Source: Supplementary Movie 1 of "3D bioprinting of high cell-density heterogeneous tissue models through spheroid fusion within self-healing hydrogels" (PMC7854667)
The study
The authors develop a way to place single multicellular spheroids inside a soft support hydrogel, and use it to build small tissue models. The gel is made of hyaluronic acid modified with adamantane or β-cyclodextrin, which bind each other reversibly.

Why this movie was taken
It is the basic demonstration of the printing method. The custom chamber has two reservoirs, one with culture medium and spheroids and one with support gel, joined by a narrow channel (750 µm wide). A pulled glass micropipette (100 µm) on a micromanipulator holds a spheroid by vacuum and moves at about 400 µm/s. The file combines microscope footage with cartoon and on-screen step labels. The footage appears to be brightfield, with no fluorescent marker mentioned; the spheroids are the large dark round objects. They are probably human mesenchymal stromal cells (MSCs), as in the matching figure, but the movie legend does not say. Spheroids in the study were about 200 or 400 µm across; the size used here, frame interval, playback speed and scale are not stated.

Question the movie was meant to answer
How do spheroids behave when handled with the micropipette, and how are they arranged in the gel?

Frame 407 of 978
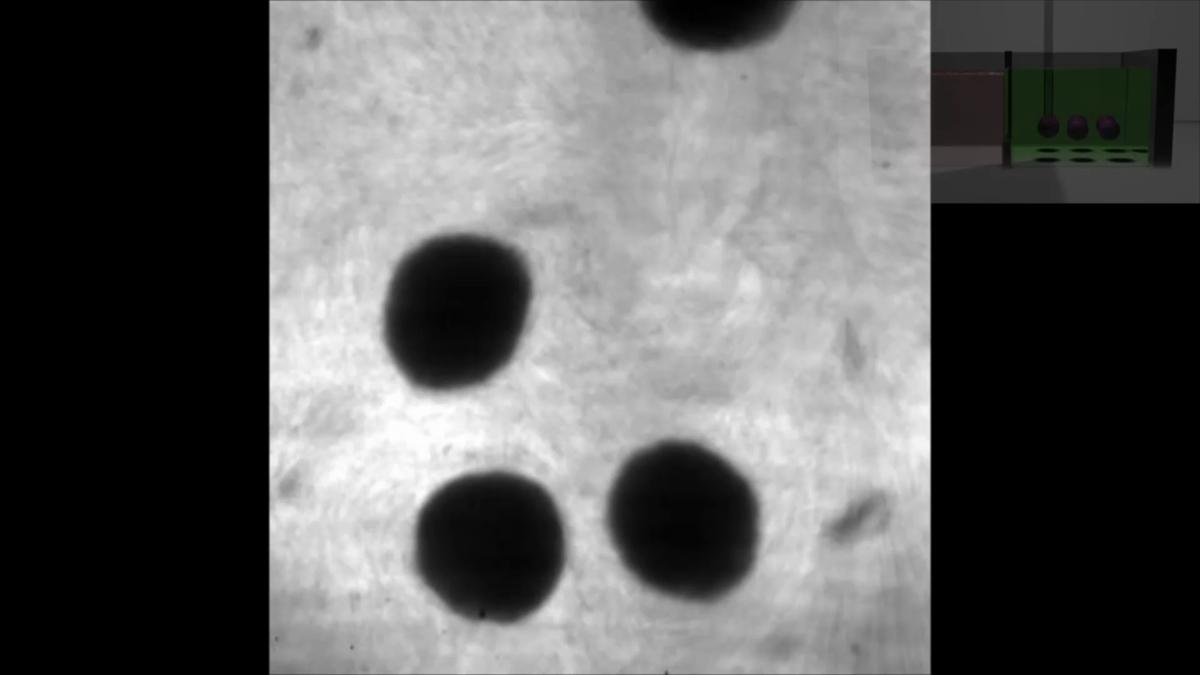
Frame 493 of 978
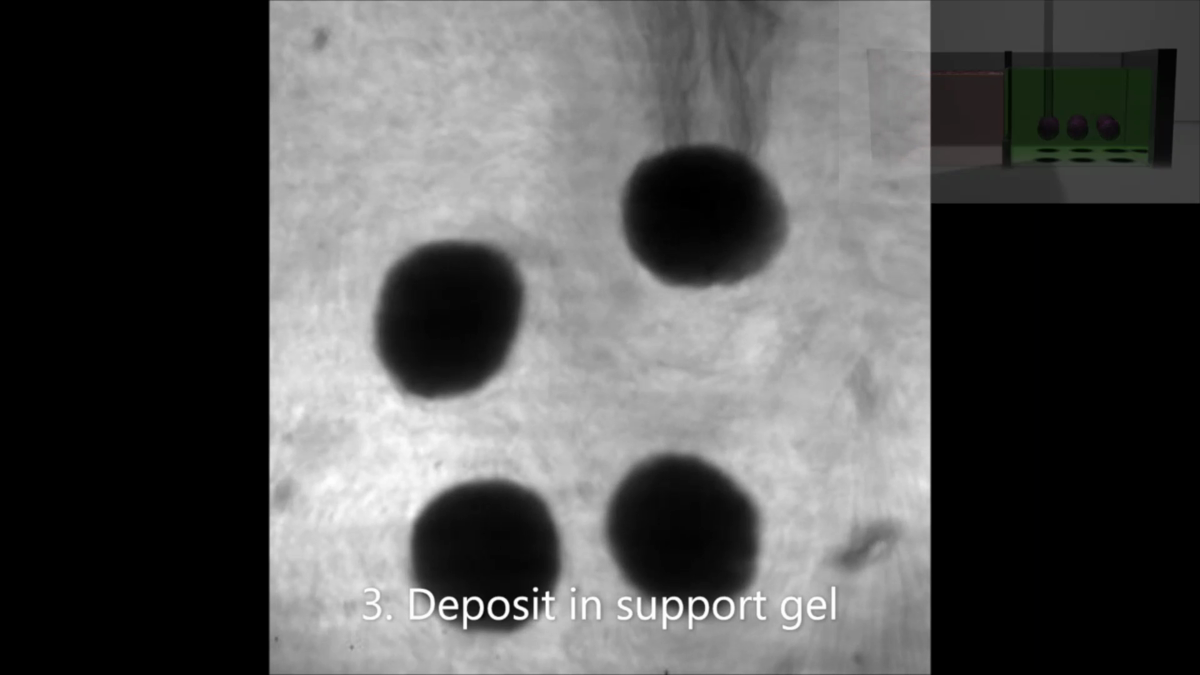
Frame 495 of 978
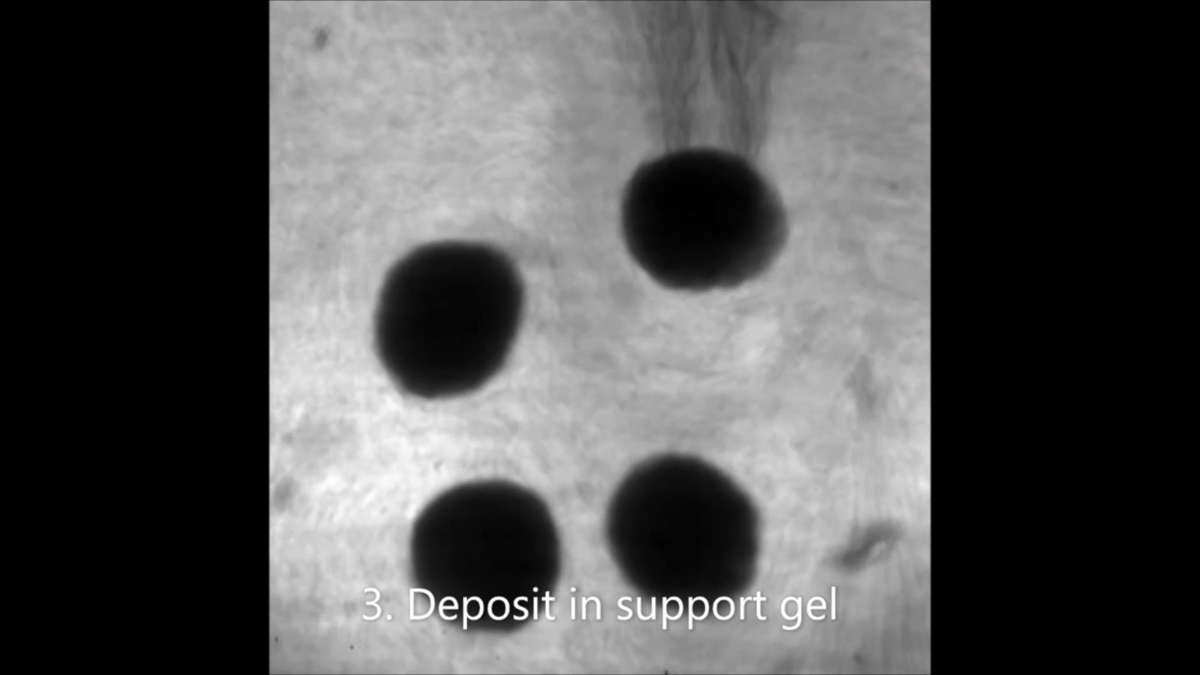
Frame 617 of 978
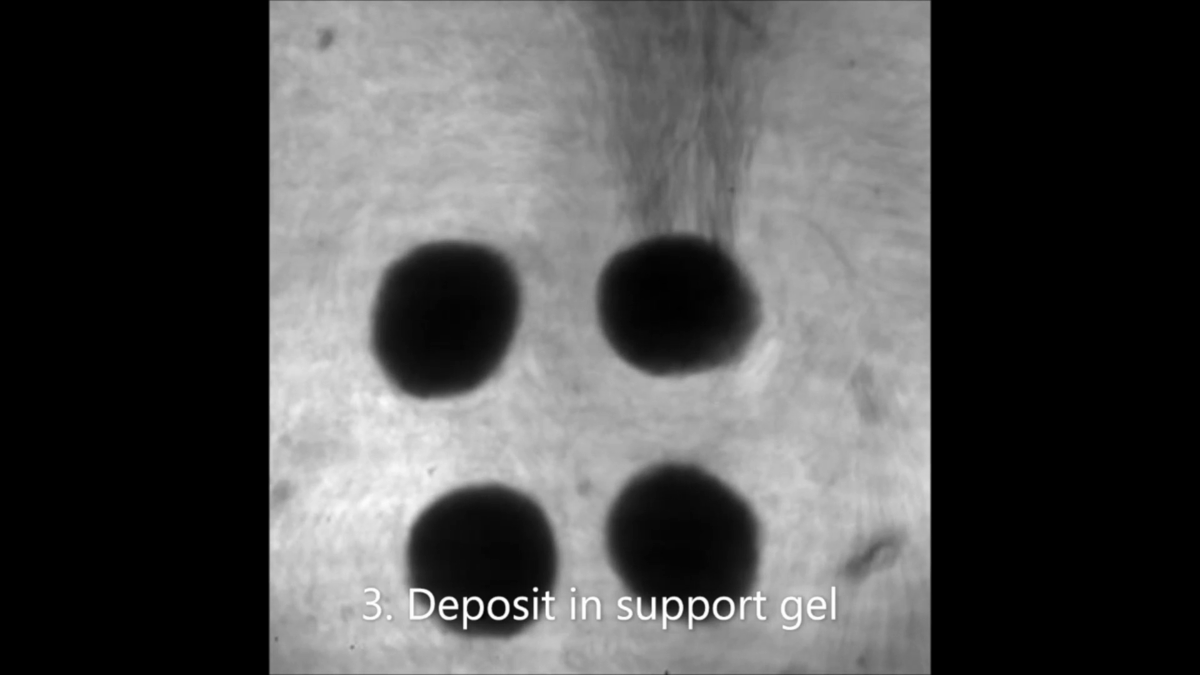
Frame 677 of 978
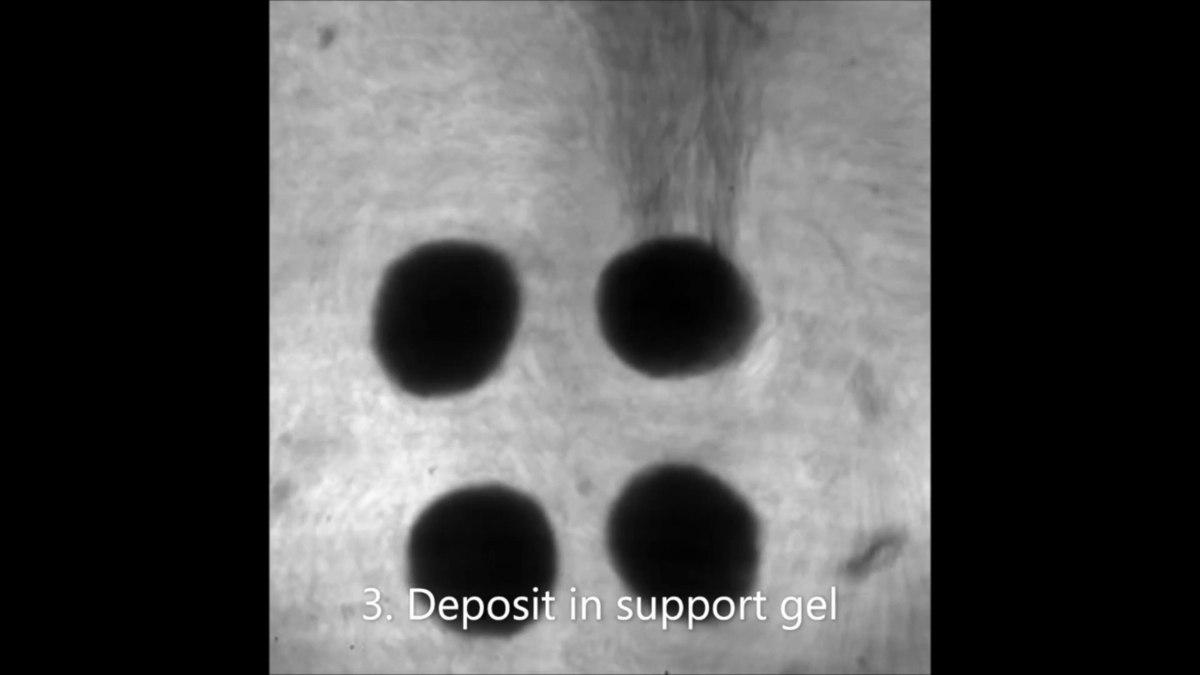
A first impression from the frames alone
Placing a fourth spheroid permanently shifts the three already placed, probably through the gel. Seen: all three neighbours move by about 7% of a diameter during the first push, along diverging directions. They recoil by only 2–4% after release and end about a tenth of a diameter from where they began. The gap between the closest pair also seems to widen slightly (my estimate is a few percent of a diameter). Inference: the host–guest gel carries both elastic and plastic strain over several spheroid diameters, so each deposit edits the earlier pattern. Errors could accumulate with print order, and because tissues must touch to fuse, a late deposit could open or close a fusion gap. The background does not mention this coupling.

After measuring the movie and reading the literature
Placing a new spheroid shifts its neighbours
In one filmed deposit, pushing a fourth cell ball into the soft printing gel moved all three balls already there by about a tenth of their width without touching them, and they had mostly not moved back when the clip ended.

Not tested, because the movie does not allow it: whether the shift lasts, whether it repeats, and whether the spheroid or the pipette shaft does the pushing. What follows is one deposit and three neighbours.

When a fourth spheroid is pushed into the gel, all 3 of 3 spheroids already there move. By the end of the push they have moved 9, 15 and 10% of a diameter, and at the end of the clip they lie 9, 14 and 8% from their starting points. Tracking jitter is under 0.1 px, against shifts of 12 to 21 px. The one ahead moves straight forward, the one beside moves mostly sideways, and all three pair distances grow. A drifting view cannot do this. Nothing touches in this plane.

The gel itself moves, and not as a block: forward and outward on the right, toward the pipette track at top left. Movie 2 shows gel left displaced after a spheroid passes, less with distance. So the gel carries the neighbours; this part is well supported.

How lasting the shift is remains open. The 3 spheroids give back only 14–29% of their peak, but 3 of 4 gel marks give back about half or more, which speaks against mostly plastic strain. Much of the spheroids' return is a nearly equal 5.5 px step, shared with gel on the left, and may be movement of the gel or stage as a whole. Slow motion continues at the end. The match between 3–7% stretch and the ~5% yield strain of the softest gel is suggestive only, since the gel used here is not stated.

The source paper holds most of the idea. It maps gel motion, warns that placed spheroids can be disturbed, plans print order and reports 8–15% drift of the new spheroid, blamed on the moving pipette. The movie agrees for the new spheroid, which is drawn back about 11% of its diameter after the nudge. The neighbours differ: they reach 79–90% of their peak before withdrawal. Their shift is not measured in any figure or supplement I opened. The authors' rings of touching spheroids, and fusion even from 50 µm apart, argue that the practical cost is small.

Outside this paper, disturbance of earlier deposits by later tool motion is known for printed fibres. What remains new is a single measurement of size and timing for spheroids moved at a distance.

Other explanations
View or stage drift as the whole effect: under 3%. All 3 distances change. The two dust specks stay within about 1 px but may sit in the optics, so they do not test the stage. As the cause of much of the shared 5.5 px recoil: about 50%, untested.
Zoom or focus: under 2%. The best rotation + scale fit leaves 4–6 px.
Direct contact: not seen in this plane; contact out of plane cannot be checked, under 5%.
Pipette shaft rather than spheroid as the main pusher: about 25%; the two move together and cannot be separated.
Withdrawal as the main cause for the neighbours: under 5%. They reach 79–90% of their peak before it and 3 of 3 move partly back during it. For the new spheroid itself withdrawal does matter: it is drawn back about 17 px, 11% of D, after frame 841, in the range the paper gives.
Slow full recovery after the clip: about 25%, untested.

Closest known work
PMC7854667 (source, opened): same gel, gel-motion maps, similar drift size, a warning about disturbing placed spheroids. Differs: measures only the new spheroid.
PMC11216718 (opened, keyword passages): nearest outside paper. A nozzle crossing earlier fibres yields the bath and deforms deposited ink, so path planning matters. Differs: fibres crossed by a nozzle, not spheroids moved at a distance.
PMC7695349 (opened, keyword passages): spheroids placed by aspiration in yield-stress gels, accuracy 19–97% of spheroid size depending on Carbopol concentration. In the passages returned, placement error of the printed spheroid, not neighbour shift.
Left as new: one measured size and timing of neighbour shift (3 spheroids, 1 deposit).

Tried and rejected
Threshold centroids of the lower spheroids were corrupted by the caption; replaced by outline fits. Chained gel tracks drifted, for example a false 66 px. Direct matching with a 30 px search saturated on the right; repeated with 70 px. My earlier statement that a mark near the left edge stays within about 3 px is withdrawn: the template included the frame border and jumped by 70 px in a check. Its centroid moves about 9.5 px and returns to 3.5 px; the neighbour positions relative to it in a check are also discarded. Far-right gel patches in a check have a wide spread and are not used. Dust as a stage test: inconclusive. No scale in this scene, so no conversion to µm.

